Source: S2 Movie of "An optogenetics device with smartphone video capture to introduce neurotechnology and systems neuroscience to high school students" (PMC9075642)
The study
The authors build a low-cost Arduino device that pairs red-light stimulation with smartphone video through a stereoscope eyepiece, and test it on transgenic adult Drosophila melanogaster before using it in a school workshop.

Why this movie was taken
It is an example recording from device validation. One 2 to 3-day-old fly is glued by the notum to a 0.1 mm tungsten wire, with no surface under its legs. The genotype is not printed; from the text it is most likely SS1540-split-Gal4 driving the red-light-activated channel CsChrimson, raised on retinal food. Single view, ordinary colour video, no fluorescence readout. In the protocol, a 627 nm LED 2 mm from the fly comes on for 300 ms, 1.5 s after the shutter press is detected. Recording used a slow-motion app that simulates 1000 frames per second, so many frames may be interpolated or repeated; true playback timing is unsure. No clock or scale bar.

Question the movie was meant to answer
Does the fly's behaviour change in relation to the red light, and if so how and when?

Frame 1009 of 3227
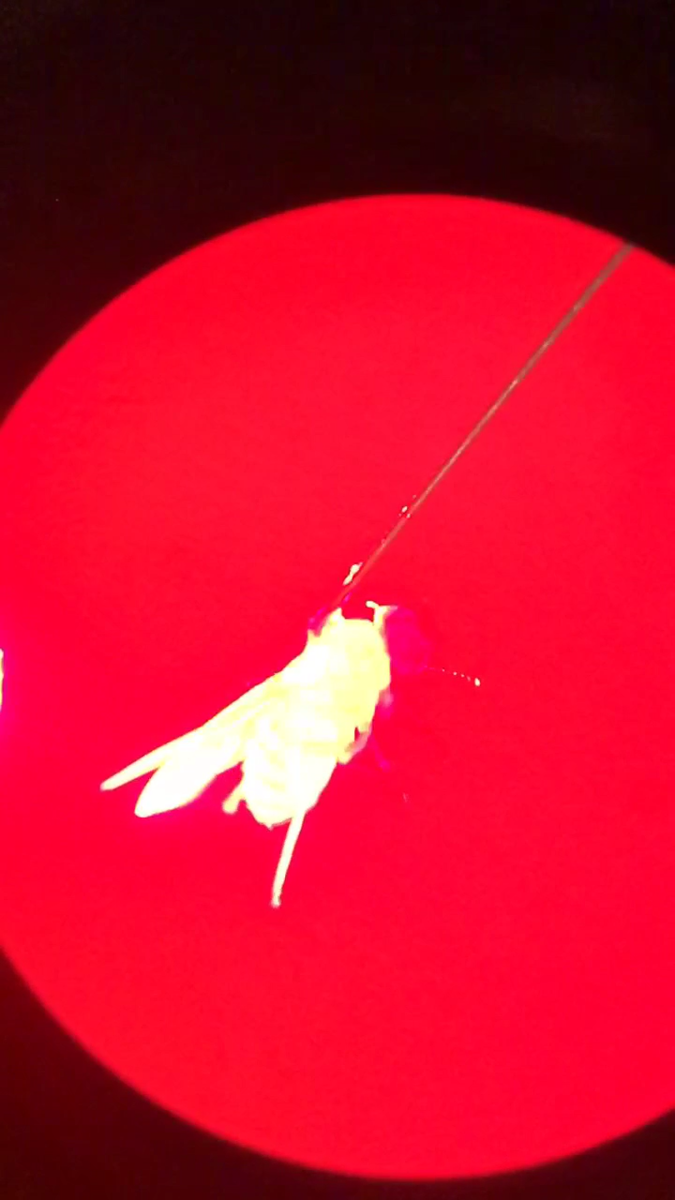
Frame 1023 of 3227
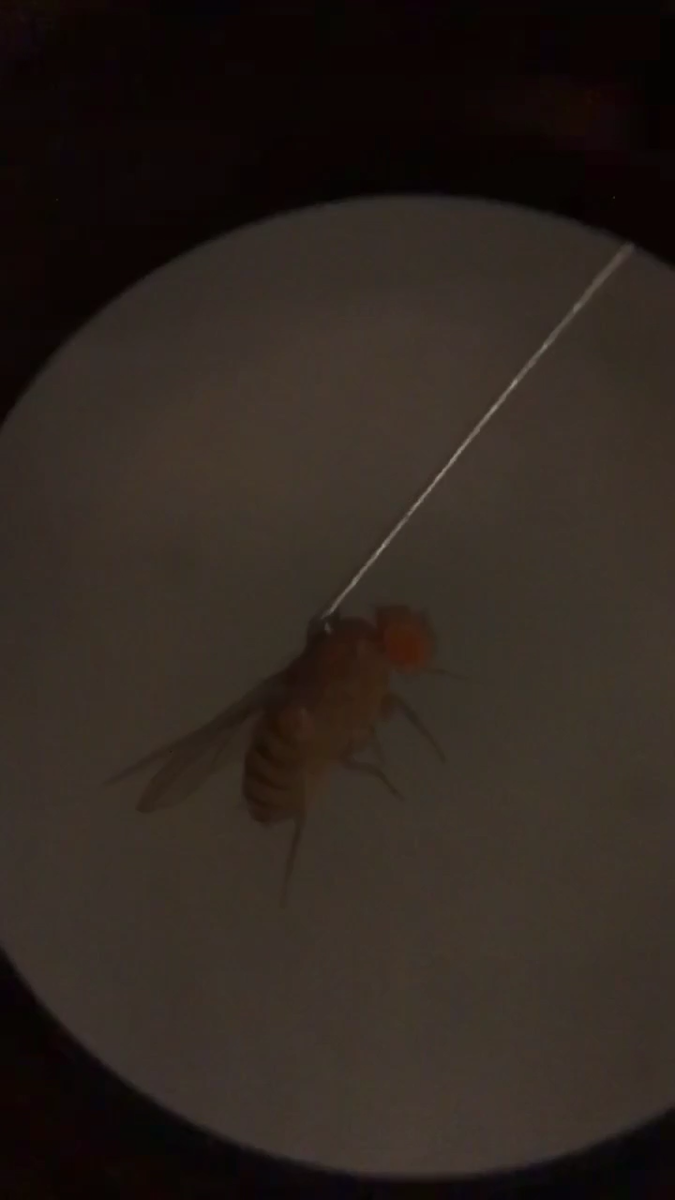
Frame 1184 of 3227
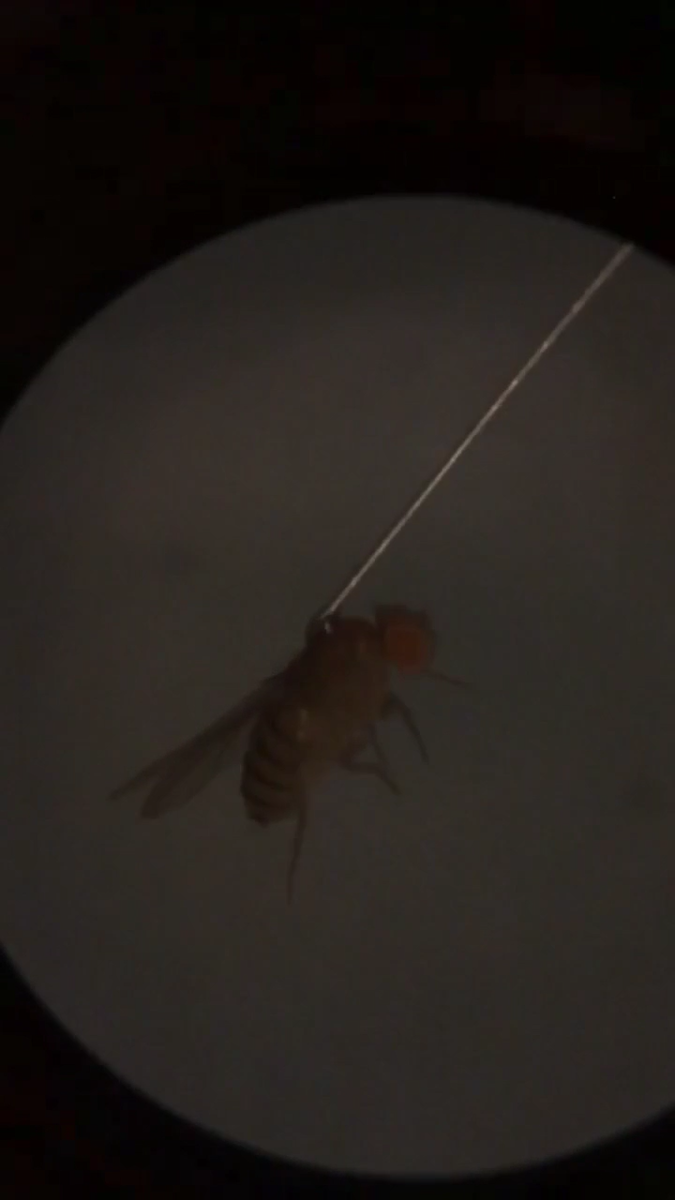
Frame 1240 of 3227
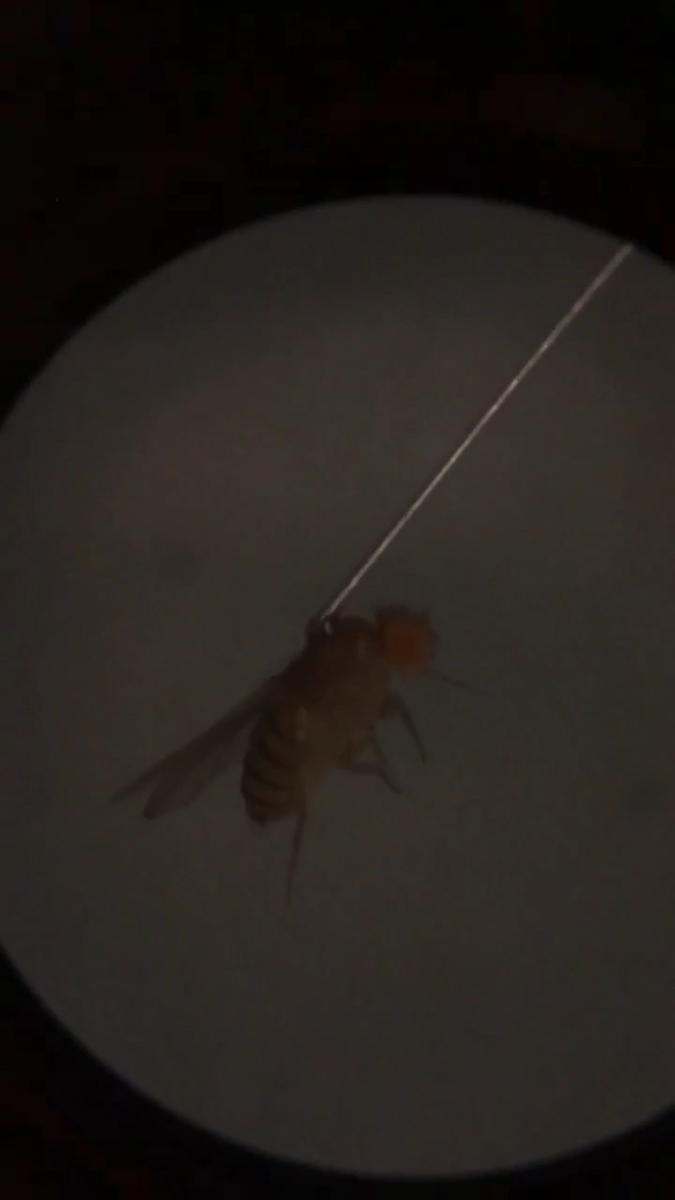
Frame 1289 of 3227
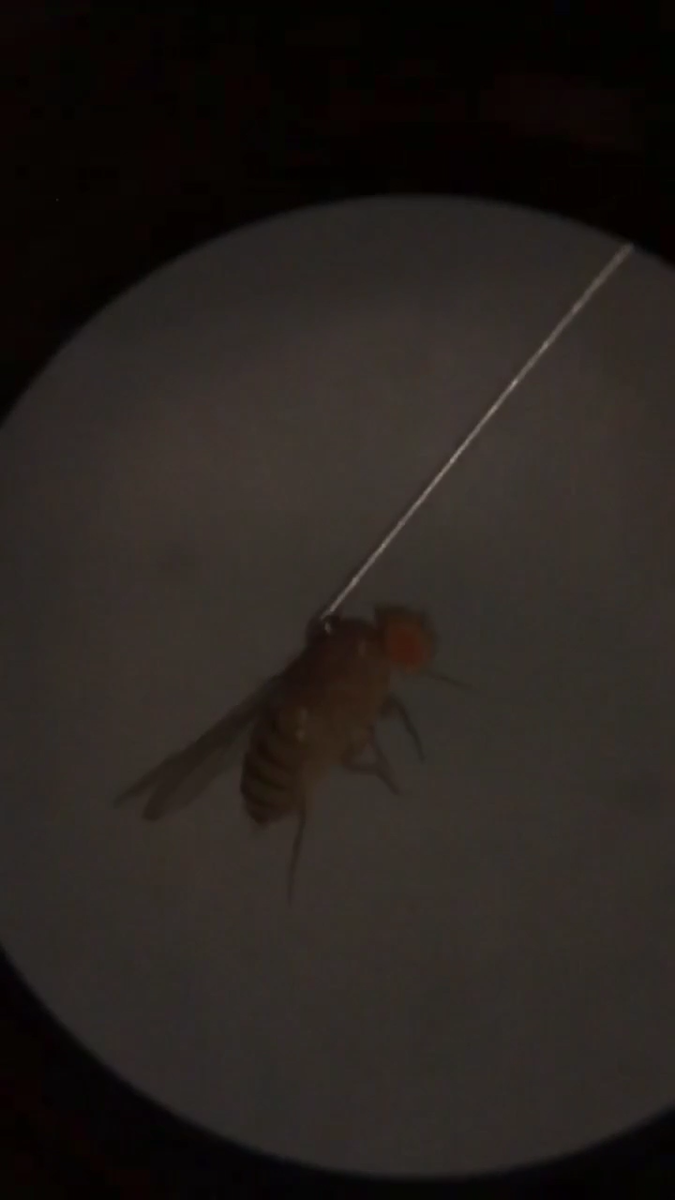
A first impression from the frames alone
Stillness of nearly 600 frames after the pulse, unlike anything in the baseline. Seen: from 1023 to 1565 the extended hind leg, bent middle leg, forelegs and raised wings keep almost the same posture, apart from a slight foreleg flexion and wing sinking early on. Before the light, posture changed visibly over any 60 frames. Known: CsChrimson current decays far sooner than this, and DNp09 activation in free flies is reported to give running, then freezing (PMC6135764). Inference: a circuit state may outlast the drive, or this is startle freezing or a chance rest. Caveat: these are also the dimmest frames, so tremor-sized movements could be lost, though leg outlines remain readable.

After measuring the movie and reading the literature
Fly stays frozen after the red light ends
In one hanging fly, a red pulse meant to switch on freezing neurons is followed by about 570 frames in a nearly fixed pose after the light is off, which is what the authors say this movie shows.

What could not be tested comes first: this is one fly and one pulse, with no movie of an unfed or wild-type control. The cause and the mechanism are therefore not shown by the movie.

The stillness itself is real. Before the light, a median of about 2,000 fly pixels change over 30 frames, and the longest pose hold is 54 frames at the 1,000-pixel criterion. In frames 1300-1600 the median is zero, and 1108-1588 is the only long quiet run outside the red frames. Brightened frames show nearly the same pose from 1021. The foreleg starts to extend around 1609-1645, and struggling is back by about 1663-1705. That gives about 570 frames without brisk movement. It is not a perfectly fixed pose: there is slow creep, and a strict hold lasts only about 250-320 frames.

The first reader worried that the frames are dark. Pre-light frames dimmed to the same level still show their motion, and the dim frames after 1600 show it too. Kept frames are not exact copies.

During the light the fly holds its pose until about 787, moves wings and legs until about 910, and settles near 955-990, so the freeze begins inside the pulse. Saturation makes these times approximate, and the movement may be no more than its earlier struggling.

The best explanation is the authors' own. S2 Movie is their 'Freeze example'. Freezing is scored as at least 120 ms without leg motion after the light, and Figure 3A draws freezing during and after the light, then renewed movement. About 60% of 80 retinal-fed and 20% of 79 unfed flies froze, with no bar for 48 wild-type flies. That speaks against a plain startle across the group, though not for this fly.

One measurement goes against reading too much into it. In the other movie an escape-genotype fly is also still before its pulse, and after its leg movements fade it is still for longer than this one, 1261-2381. Its legs do keep moving for some hundred frames after the light, but long stillness on a wire is not special to freezing neurons.

The idea that a circuit state outlasts the drive remains possible and untested; channel current or held posture would look the same. Free flies of the same line are reported to run and then pause during light. I found no paper timing the tethered after-freeze. What is left is a duration in one animal, so I score it low.

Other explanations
1. Startle to the flash or to sudden darkness, or a general after-effect of activity: about 12%. For: the escape fly also becomes still after its pulse. Against: its legs keep moving for some hundred frames first, and wild-type flies show no freezing bar.
2. Chance rest: about 6%. For: a tethered fly can hang still for long. Against: no other hold above 66 frames at 1000 px (102 at 1500 px) in this movie, though there is only one pulse.
3. Dim or repeated frames: about 1-2%. Against: dimmed baseline still shows motion, no exact repeats among kept frames. Only every sixth frame was decoded, so interpolation between them is unchecked.

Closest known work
PMC9075642 (source, opened): the same event, described and drawn. Left over: its duration in this one fly.
PMC6135764 (opened, passages): same line SS01540, free flies, 2 s red light, running and freezing, jumps at light offset. Differs: free flies, freezing scored during light.
PMC6031430 (opened, passages): same line, 15 s light, free flies repeatedly ran then paused during the light. Movement followed by a pause is therefore already known for this line; differs: free flies, long light.
PMC11446846 (opened, passages): Brake neurons lock legs once grounded during walking. Differs: other neurons.
Four searches gave no paper timing the tethered after-freeze; this is not proof of absence.

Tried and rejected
Dim-frame artefact: dimming the baseline did not hide motion. Repeated frames: none exact. Escape movie as a negative control: rejected, other genotype, and it showed longer stillness. Pixel counts inside the pulse: unreliable through saturation and an exposure step. Frames 1040-1100: metric inflated by exposure recovery, judged by eye. Patch registration as proof of drift: weak. My earlier wording that movement filled the first 190 frames of light was wrong; the pose is roughly held until about 787.

